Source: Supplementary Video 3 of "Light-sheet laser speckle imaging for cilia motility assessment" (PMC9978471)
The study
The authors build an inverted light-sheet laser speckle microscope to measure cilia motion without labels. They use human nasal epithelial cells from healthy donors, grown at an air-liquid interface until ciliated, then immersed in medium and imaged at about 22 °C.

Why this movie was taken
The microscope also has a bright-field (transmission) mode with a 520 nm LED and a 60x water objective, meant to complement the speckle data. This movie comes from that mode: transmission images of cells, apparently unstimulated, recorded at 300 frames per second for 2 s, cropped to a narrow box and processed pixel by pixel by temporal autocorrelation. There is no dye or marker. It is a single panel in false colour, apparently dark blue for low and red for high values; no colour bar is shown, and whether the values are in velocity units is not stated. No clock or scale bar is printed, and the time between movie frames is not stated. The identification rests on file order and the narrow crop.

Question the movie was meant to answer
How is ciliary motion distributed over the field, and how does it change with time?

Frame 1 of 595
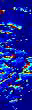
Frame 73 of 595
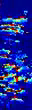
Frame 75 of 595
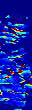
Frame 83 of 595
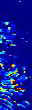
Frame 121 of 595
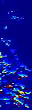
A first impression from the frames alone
Two different beat rates appear to occupy the same patch of cilia, beside a third rate at the quieter end. Seen: sampled maps about 51 apart (136, 187, 238, 289, 340, 442, 493, 544) tend to show flat bands in the central-to-far stretch. Maps 68 apart (119, 187, 255, 323, 391, 459, 527) repeatedly show long oblique streaks at the far end. The quieter-end stack returns about every 56. These strobes support the notes' rhythms of roughly 53, 70 and 56 maps. Established: cilia on one airway cell usually share a frequency, while neighbouring cells can differ. Inference: the overlapping 53- and 70-map bundles are two tufts projected onto one another at different depths. The less ordinary alternative is one cell whose cilia have split into two frequency groups. No cell border is visible, so the movie cannot choose. If the cause is depth, a single local frequency from transmission data would merge two cells.

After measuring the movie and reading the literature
Three beat rates beside one nasal cell edge
In one 2-second recording beside one nasal cell edge, three groups of cilia each hold their own steady beat rate (about 4.3, 5.3 and 5.7 per second), and the slowest and fastest move over partly the same stretch; whether they belong to different cells was not seen.

Cilia on one airway cell usually share a rate, while neighbouring cells may keep different time. Cell identity cannot be tested in this movie: it has no borders, no focus series and no raw video. What follows is what the pixels show in one 2-second recording of one field.

Three rates are present. The near end beats every 56.26 ± 0.10 frames (11 strokes); the far stretch holds two more clocks, at 69.57 ± 0.13 (9 strokes) and 53.05 ± 0.09 frames (11 strokes). At 300 maps per second these are 5.33, 4.31 and 5.66 Hz. They are not multiples of one beat: a 4:3 relation is about six standard errors off, and folding at a sham period smears every stroke. An independent fit finds the same two far rates. No coupling between them was detected, but with 9 and 11 strokes it could be missed.

The shared ground is real at a coarse scale. Of 40 small windows, 26 hold both rates, which is what chance overlap predicts (26.6), while their strengths anticorrelate. At finer scale nearly every block is dominated by one rate. The groups are nested fans: the fast one near the cell surface, the slow one around and beyond it. The oblique far streaks belong to the slow group's return stroke (5 of 5), while its other stroke (6 of 6) and the fast strokes (5 of 5) are nearly flat. An apparent reversed stroke in the fast group failed a per-stroke test, 6 against 5, and is withdrawn.

Figure 3a places the box just outside a bright edge, so this looks like cilia in side view over about 20 µm. Separate cells are the likeliest cause, since cilia on one human bronchial cell were found to share a frequency (PMC5799192). Depth overlap is plausible but weaker, because the two rates interleave more than they mix. One cell with two rates remains possible.

The main evidence against a stable three-rate field is the speckle movie of the same stated area: one rate, 5.22 Hz, in 4 of 4 regions, although the test would have found the Video 3 pattern at 25% strength. It was recorded at another moment and in an oblique plane, so it limits rather than refutes the finding.

The paper reports one frequency from another box and calls this movie metachronal waves. A stable wave cannot join groups running at unlocked rates. The nearest paper, on zebrafish nose, already shows local frequency patches tied to cells (PMC9940908). What is left is one human example and a caution: a single bright-field frequency can hide two rates.

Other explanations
1. One cell split into two frequency groups, about 10%. For: nested territories, no border seen. Against: one frequency per cell in the literature. Not excluded.
2. Separate cells side by side, little depth overlap, about 25% (counted within the 85% above). For: anticorrelation. Against: both in 26 of 40 windows.
3. One beat, harmonics or 3:4 locking, about 2%. Against: about 6 SE off 4:3; sham fold smears.
4. Processing or display artefact, about 3%. A common window or colour map cannot make three local clocks; the same decoding gives one rate in S1.
5. Weak coupling between the far clocks: not detected, but underpowered. Fast strokes against slow phase R2 0.11, p = 0.64; slow against fast R2 0.50, p = 0.14. "Independent" therefore means not locked, not uncoupled.

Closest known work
Nearest: PMC9940908 (opened, passages): zebrafish nose; frequency patches, no global synchrony; light-sheet of single labelled cells beside transmission shows a cell matches its patch; patches consistent across depth planes. Same: local rates. Differs: fish; no two rates resolved over shared rows.
PMC5799192 (opened, passages): human bronchial cultures; cilia on one cell share a frequency; neighbouring cells can show two beat directions. Differs: no overlapping tufts in the passages read.
PMC4518898 (abstract opened): nasal brushings, one frequency per segmented region and a "variety of frequencies" on one sample.
PMC10394421 (opened, passages): per-pixel frequency histograms.
PMC7312665 (opened, passages): stroke geometry. PMC7616087 (opened): Xenopus bundles. PMC3607980 and PMC6467870 opened, no matching passage.
Left as new: only this example, two unlocked rates over partly shared ground in a human nasal bright-field movie presented as metachronal waves.

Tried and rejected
Opposed stroke direction of the fast group: suggested by folded maps, rejected on a per-stroke test: travel sign was mixed in 11 fast strokes (6 toward small rows, 5 toward large), against 8 of 8 and 11 of 11 toward large rows for the slow and near groups. Claim dropped.
Oblique streaks as a bundle of their own: rejected, they are one of two slow strokes.
Comb at 0.0095 (half rate): a multiple-counting effect, no line there. 3:4 locking: rejected by timing. Sum tone at 0.033: none seen.
Fast score in the near end (30 of 30 windows) is leakage from the nearby 56-frame line; the fit gives 0%.
Peak picking on weak slow up-strokes gave irregular intervals (48-105 frames); only down-strokes were timed.
Second rate in S1: none; box registration read from Fig. 3a is approximate.
In the central rows 62-84, angles differ little between rhythms (-18 to 6°).

